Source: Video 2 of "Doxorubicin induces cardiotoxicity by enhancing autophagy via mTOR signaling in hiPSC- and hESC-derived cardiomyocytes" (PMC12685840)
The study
The authors turn human induced pluripotent stem cells (hiPSCs) and human embryonic stem cells (hESCs, H9 line) into cardiomyocytes in culture, using CHIR99021 and then IWP2, and use them to study the cardiac effects of the drug doxorubicin.

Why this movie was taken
It is part of the basic characterisation of the differentiated cells, at about day 10 of differentiation, before purification, replating and the drug experiments. The paper cites one video pair, S1 and S2, for the two cell types; from that order this one is probably the hESC-derived cells, but the file has no caption or label, so this is unsure. It is a single greyscale transmitted-light view of a dense cell layer, with no fluorescent marker. No drug treatment or electrical stimulation is mentioned for it. Frame interval, playback speed and scale are not given; no clock or scale bar is visible. Of 239 frames, about 127 are distinct, so many are repeats.

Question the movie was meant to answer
What, if anything, does the cell layer do over time, where in the field, and with what pattern?

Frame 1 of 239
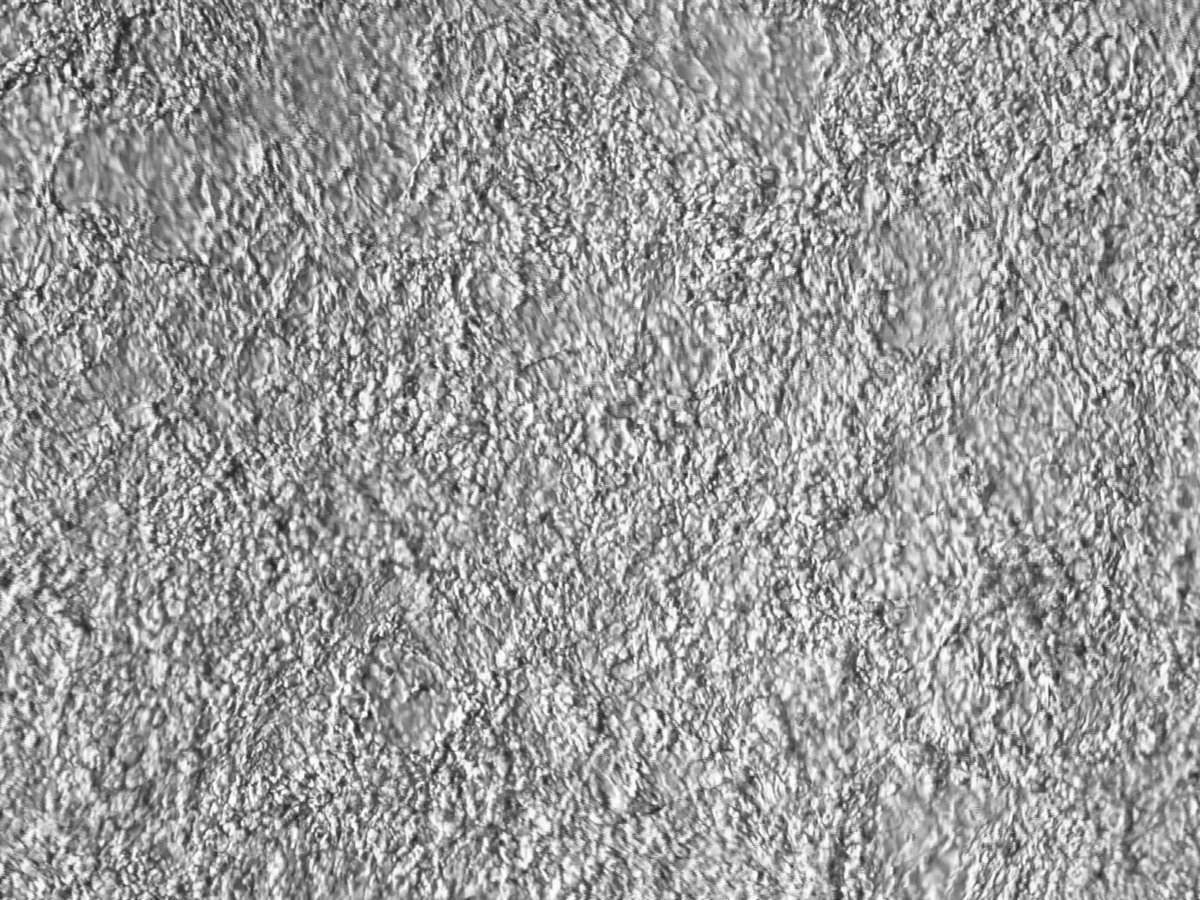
This is a dense sheet of human pluripotent stem cell derivatives, probably from hESCs, about ten days into cardiac differentiation. CHIR99021 inhibited GSK3 and raised Wnt signalling, pushing the cells into mesoderm; IWP2 then blocked Wnt secretion, favouring cardiac fate. Because purification has not happened yet, the sheet probably mixes immature cardiomyocytes with non-muscle cells, which cannot be told apart here without a marker. In a related protocol only about 31% of cells carried cardiac troponin T at day 10 (PMC6831300).

In other work, such cardiomyocytes often beat spontaneously by this stage. Pacemaker currents and calcium cycling depolarise the membrane, calcium entry and release from internal stores let myosin pull on actin in young sarcomeres, and gap junctions pass the excitation to neighbours. The movie asks whether this sheet contracts unprompted, and whether it does so as isolated patches or as one coupled tissue.

At this moment the cells form a continuous, crowded layer without obvious bare gaps. Smoother islands, one in the upper left and one on the right above a dark cluster of cells, may be thinner or lie at another depth. Faint comb-like fringes among the cells beside the upper-left island suggest they were already moving when the frame was captured, as happens when tissue shifts between the two half-scans of an interlaced camera. One still frame cannot show whether the tissue is shortening or recoiling, so it serves as the positional reference for later movement.

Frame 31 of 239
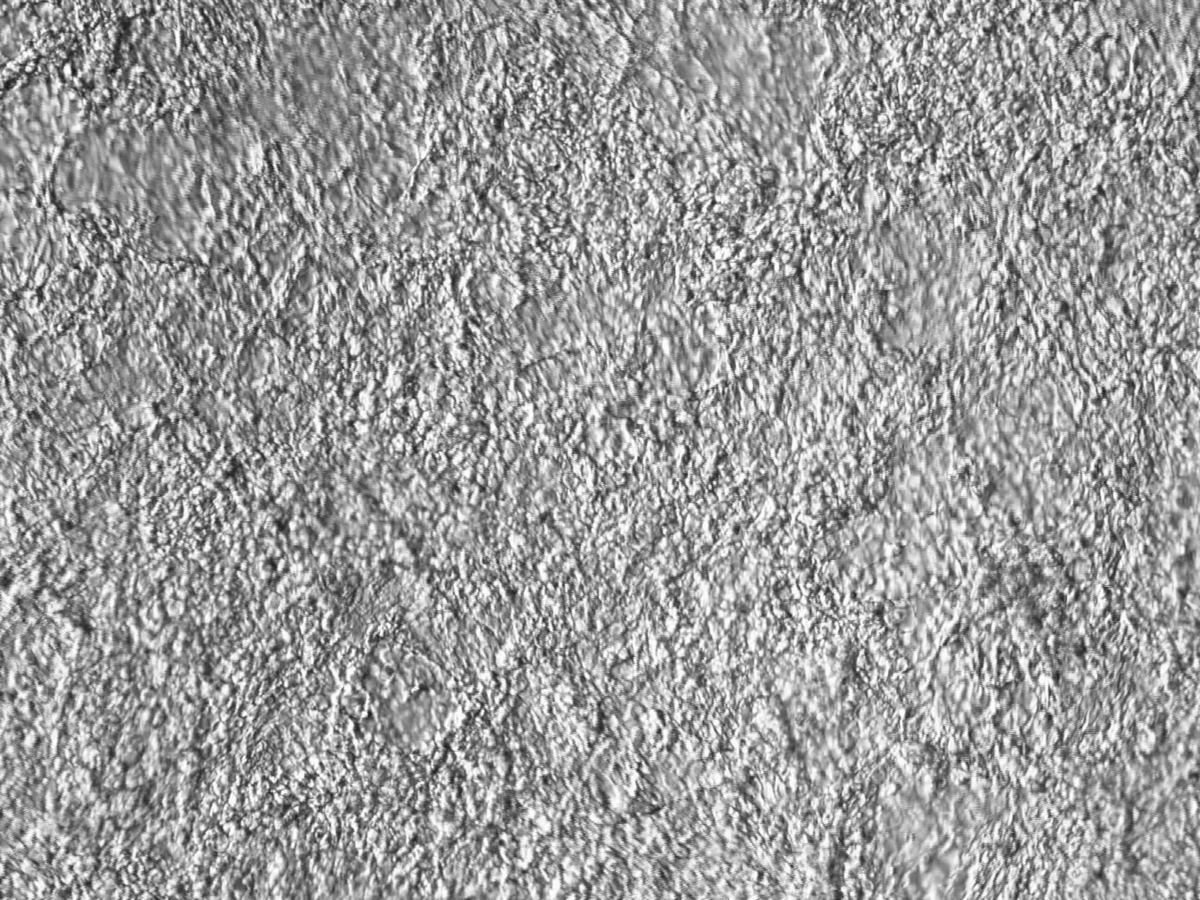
The sheet tells us nothing new here, because the recording appears to hold one moment of it. No cell group shifts by a measurable amount, not even 0.01% of the field width, and only faint flicker from compression passes over the cell borders. The faint fringes beside the upper-left island also persist. If they mark cells caught in motion, as I suggested, living cells could not keep them while standing still, so a frozen image is the better reading than a quiet tissue.

This stretch is therefore not evidence of a pause between beats, of low calcium or of detached cross-bridges, and it does not show that the myocytes are silent. Any contraction taking place meanwhile was simply not recorded. It does leave the first frame intact as a reference for where each cell group sits.

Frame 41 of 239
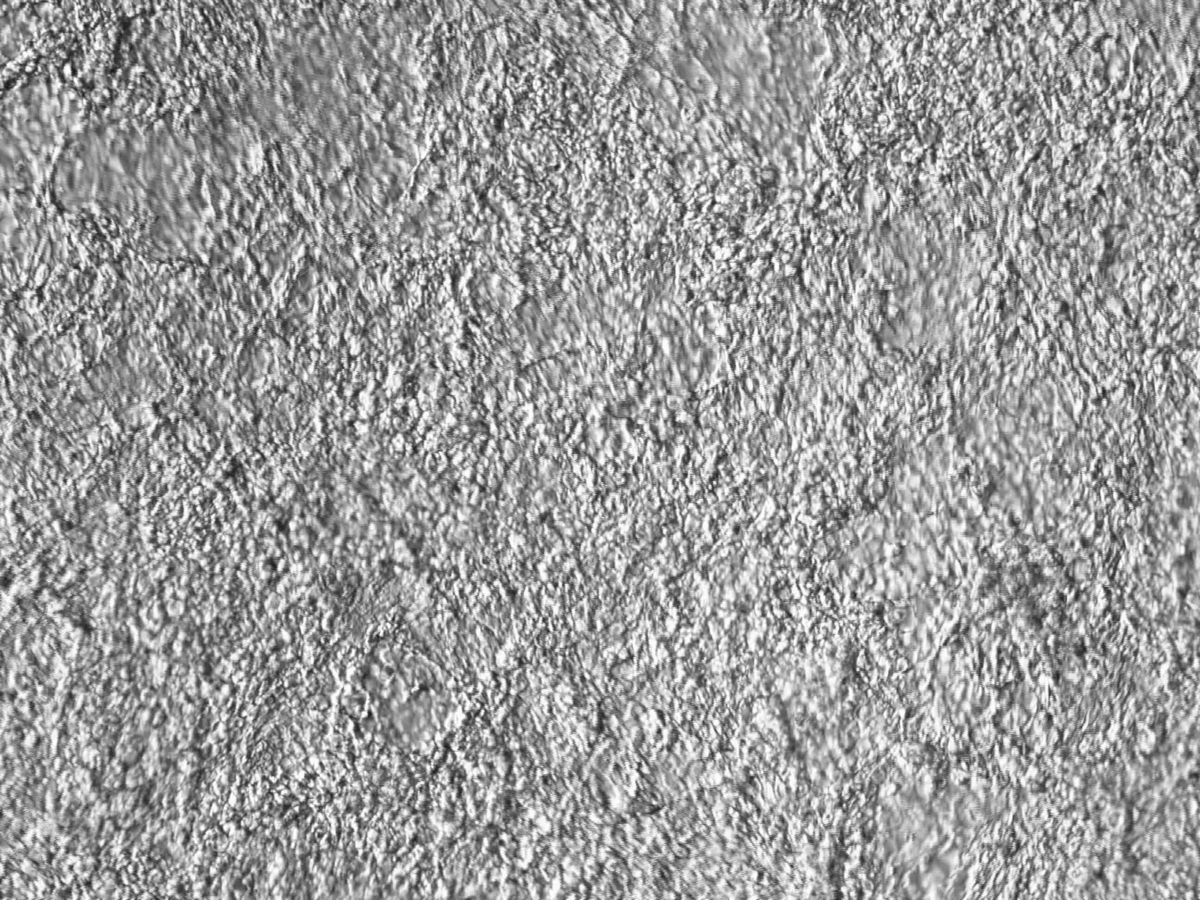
The sheet is still shown at the same moment. The cells bordering the smooth islands, the aligned strands and the dark cluster keep their spacing exactly, and the flicker in texture has no direction or spread.

Since this is probably one repeated image, its length says nothing about diastole, pacemaker drift or the strength of shortening. Whether the cells beat, and whether neighbouring groups are coupled, has to wait for the next distinct moment of the tissue.

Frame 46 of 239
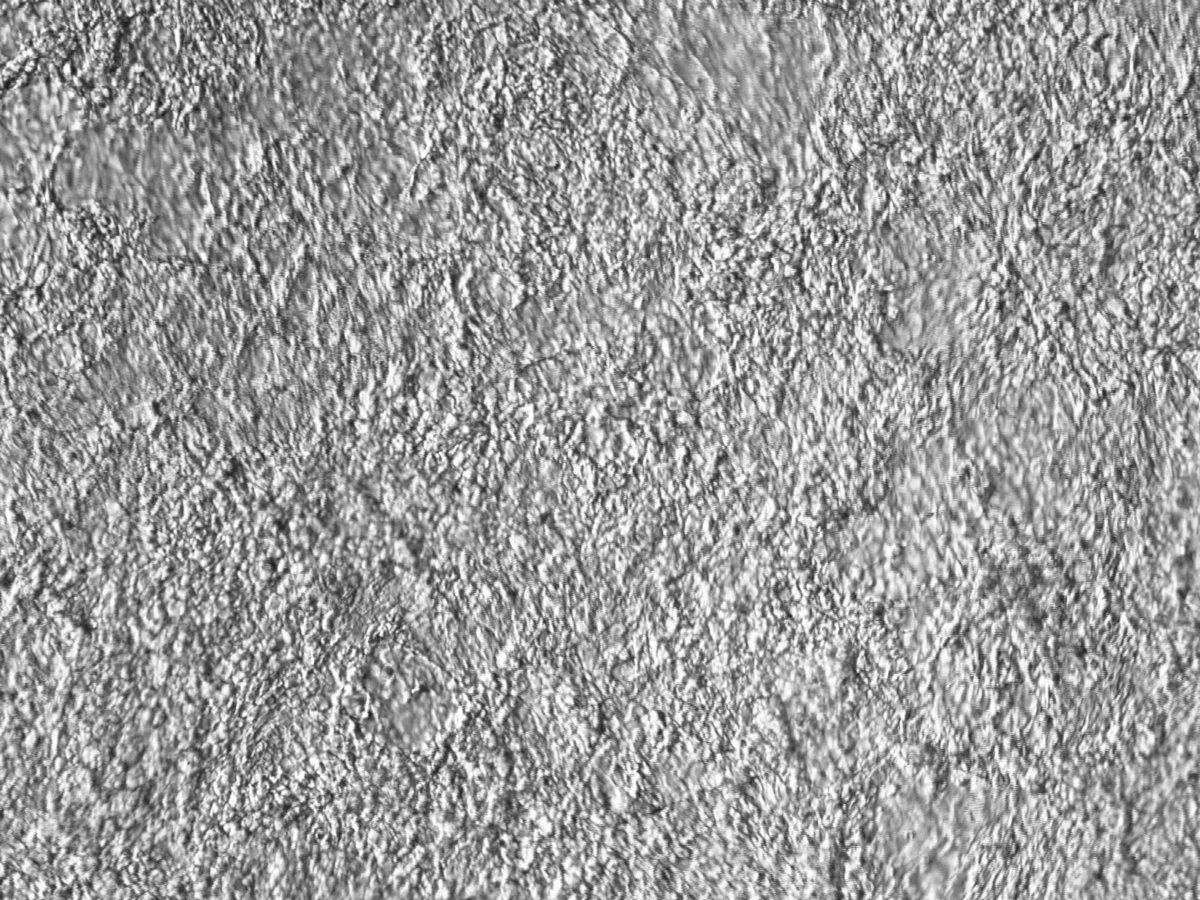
The sheet jumps to a second distinct moment in the last step, and its regions have moved in opposite directions. Cells around and below the upper-left island, and beside the upper island, have shifted by about 0.1% of the field width one way, while the right-hand island, the dark cluster and the tissue at the lower right have shifted a little further the other way. Fringes remain beside the upper-left island, where cells were probably moving as they were captured.

Opposed shifts within a single sheet rule out a jolt to the dish as the whole explanation and are hard to get from focus or compression, so the cells are probably being pulled by contractile force inside the layer. Myocytes in which calcium has engaged cross-bridges would tug on their neighbours in this way, and cells recoiling would move too. The spacing of island and cluster hardly changes, so I cannot say whether the tissue is shortening or relaxing, and the time lost before this step hides where the motion began.

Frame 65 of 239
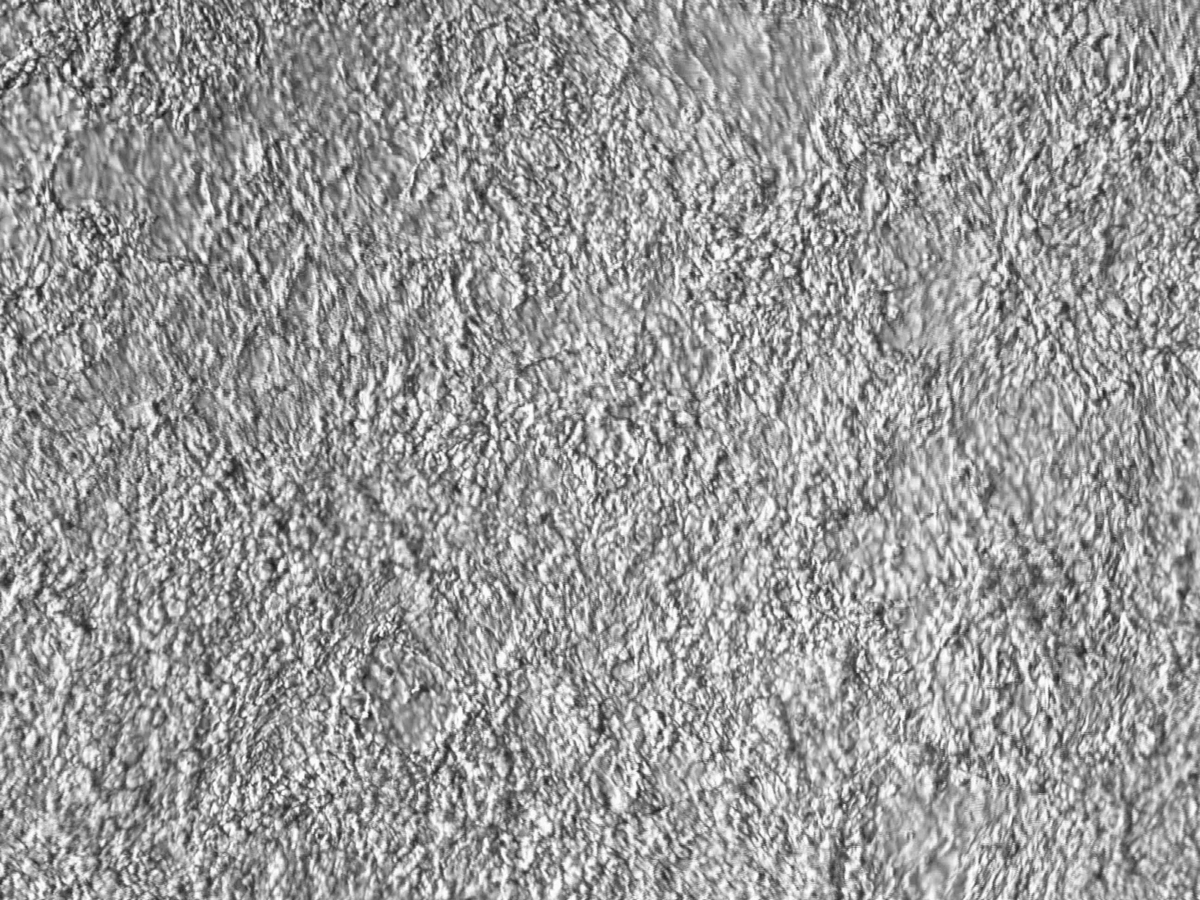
The sheet is again held at one moment, the one it reached at the last step. The streaked cells below the upper-left island, the islands and the dark cluster all keep their positions exactly, and the fringes do not fade.

This neither weakens nor supports a contraction. Real relaxation would move the cells as calcium is pumped away, and even a sustained contracture would lose its fringes once motion stopped, so the steadiness most likely belongs to the recording. The opposed shifts of left and right remain the best evidence so far that the layer itself moves.

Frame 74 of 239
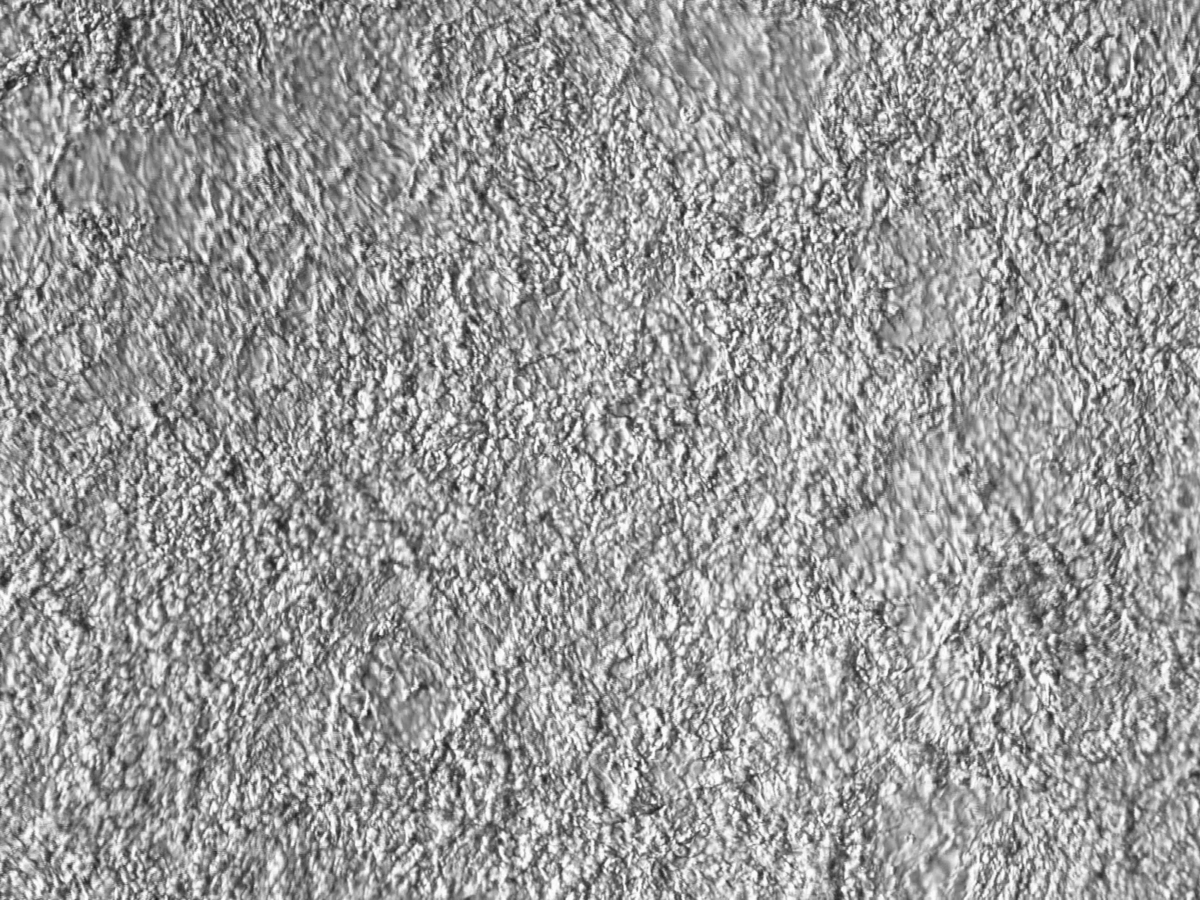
The sheet moves again in one step early in this interval, and now its right half travels together. The right-hand island, the cells between it and the dark cluster, the cluster itself and the lower centre all shift by about 0.2 to 0.35% of the field width in the direction that leads from cluster to island. The upper-left cells move slightly the opposite way. After that step the same moment is held.

Because island and cluster move nearly as one, the tissue between them neither shortens nor lengthens much. Cells there are probably being carried by pull or recoil elsewhere, as attached neighbours would be when some myocytes contract or let go. Much of the change in cell borders, from streaked to rounded, accompanies this displacement within the plane, so a focus change is not needed to explain it. The left and right sides again disagree in direction, which points to regions at different stages of one movement, but one jump with unknown lost time cannot say which is shortening.

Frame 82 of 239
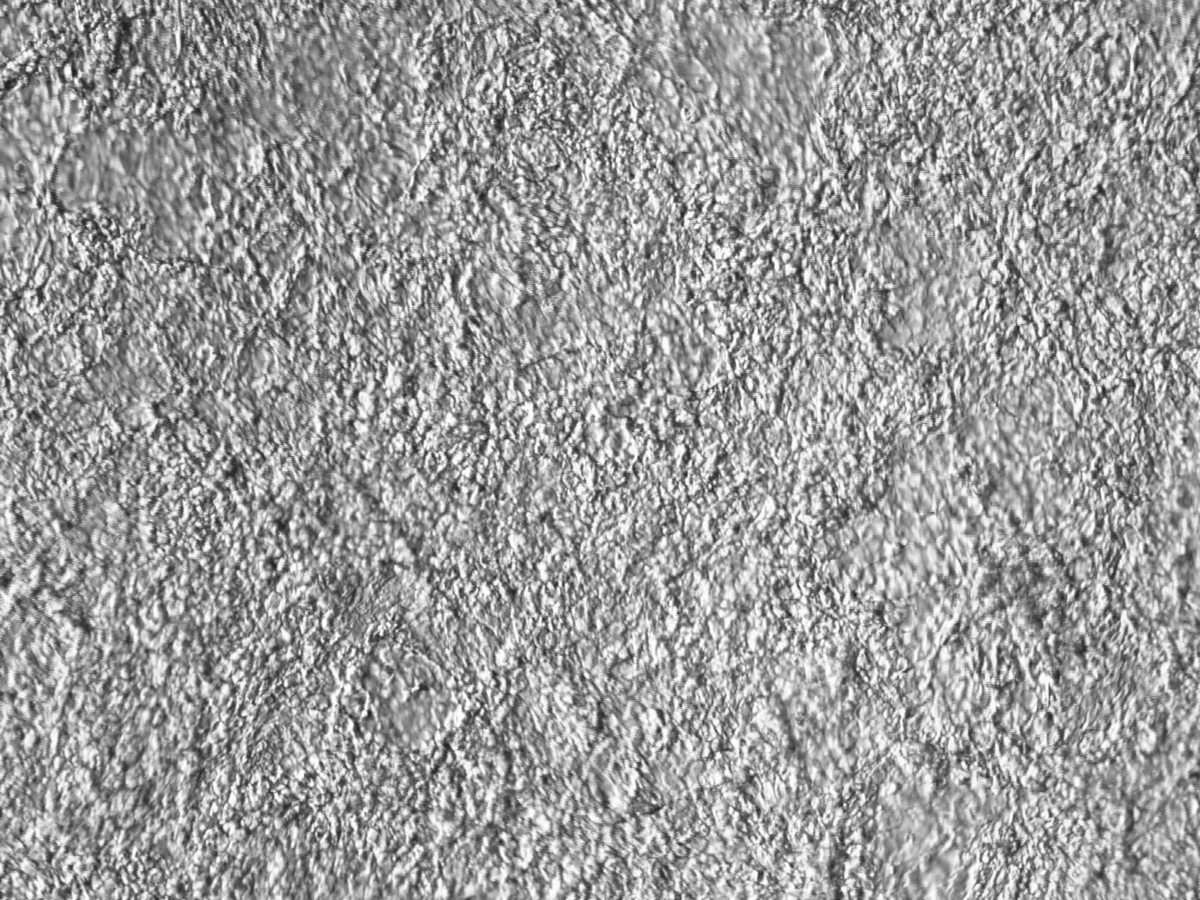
The sheet now shows a measurable local lengthening followed by shortening, the first direct sign of a reversible contraction. In the first step the dark cluster and lower-right tissue move away from the right-hand island by about 0.3 to 0.45% of the field width, while the island and the upper-left cells move the other way. The tissue between island and cluster lengthens by about 1.5%. In the last step these movements reverse and it shortens again by about 1.7%, leaving the layer in almost the arrangement it had in the first frame.

A sheet that lengthens and then regains an old arrangement behaves like an elastic tissue driven by myocytes: cross-bridges pull while calcium is high, and stretched neighbours and the attachment to the dish restore spacing when it falls. Migration or retraction would not bring cells back. The shortening between island and cluster could be active, or imposed by cells pulling from either side. The two steps are separate moments joined by lost time, so they need not belong to one beat.

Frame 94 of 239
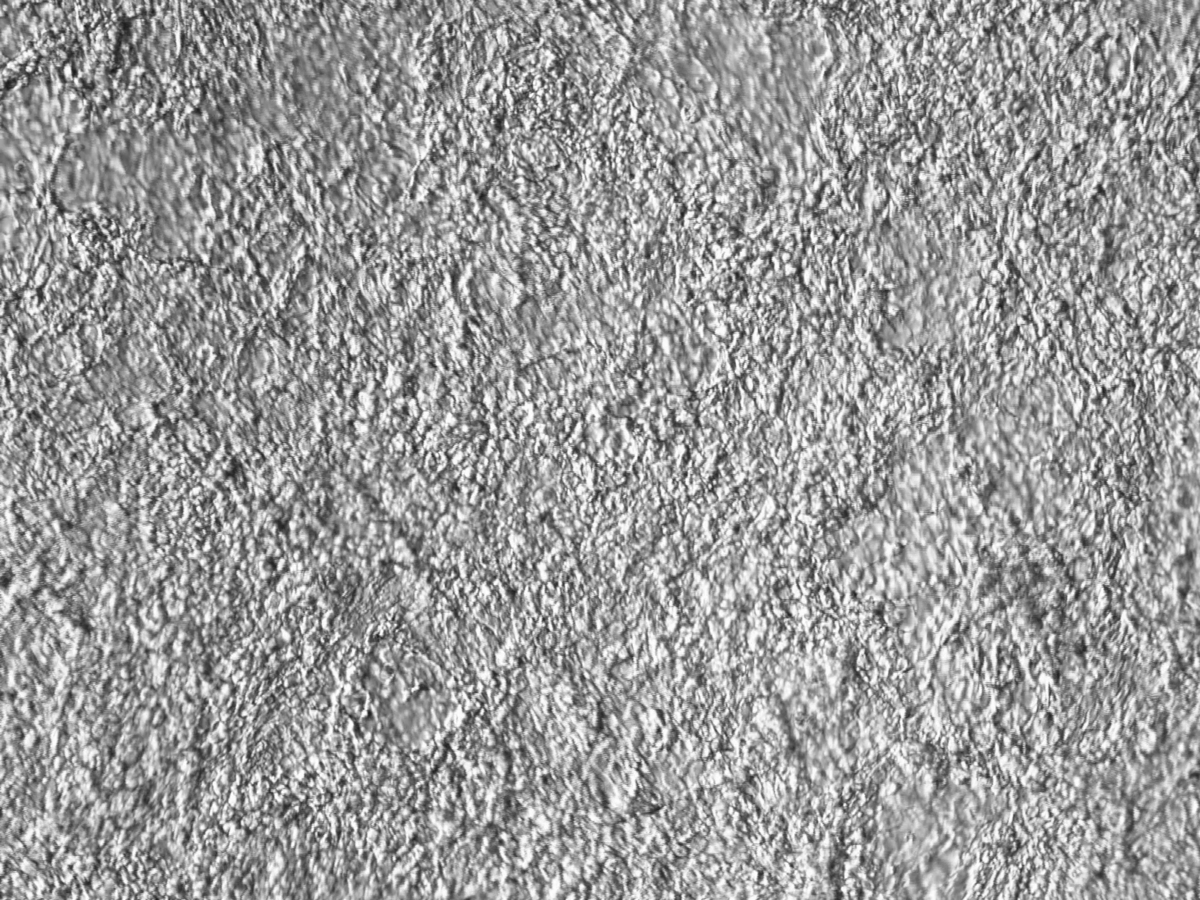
The sheet is held at the moment it reached in the last step. The cells below the upper-left island, the islands and the dark cluster keep their spacing exactly, and only compression flicker passes over their borders.

The shortened spacing between island and cluster therefore lasts only on the recording. It should not be read as the resting state of the layer, since the tissue was captured with the two drawn together, nor as a contracture, since nothing shows how long the living cells stayed this way.

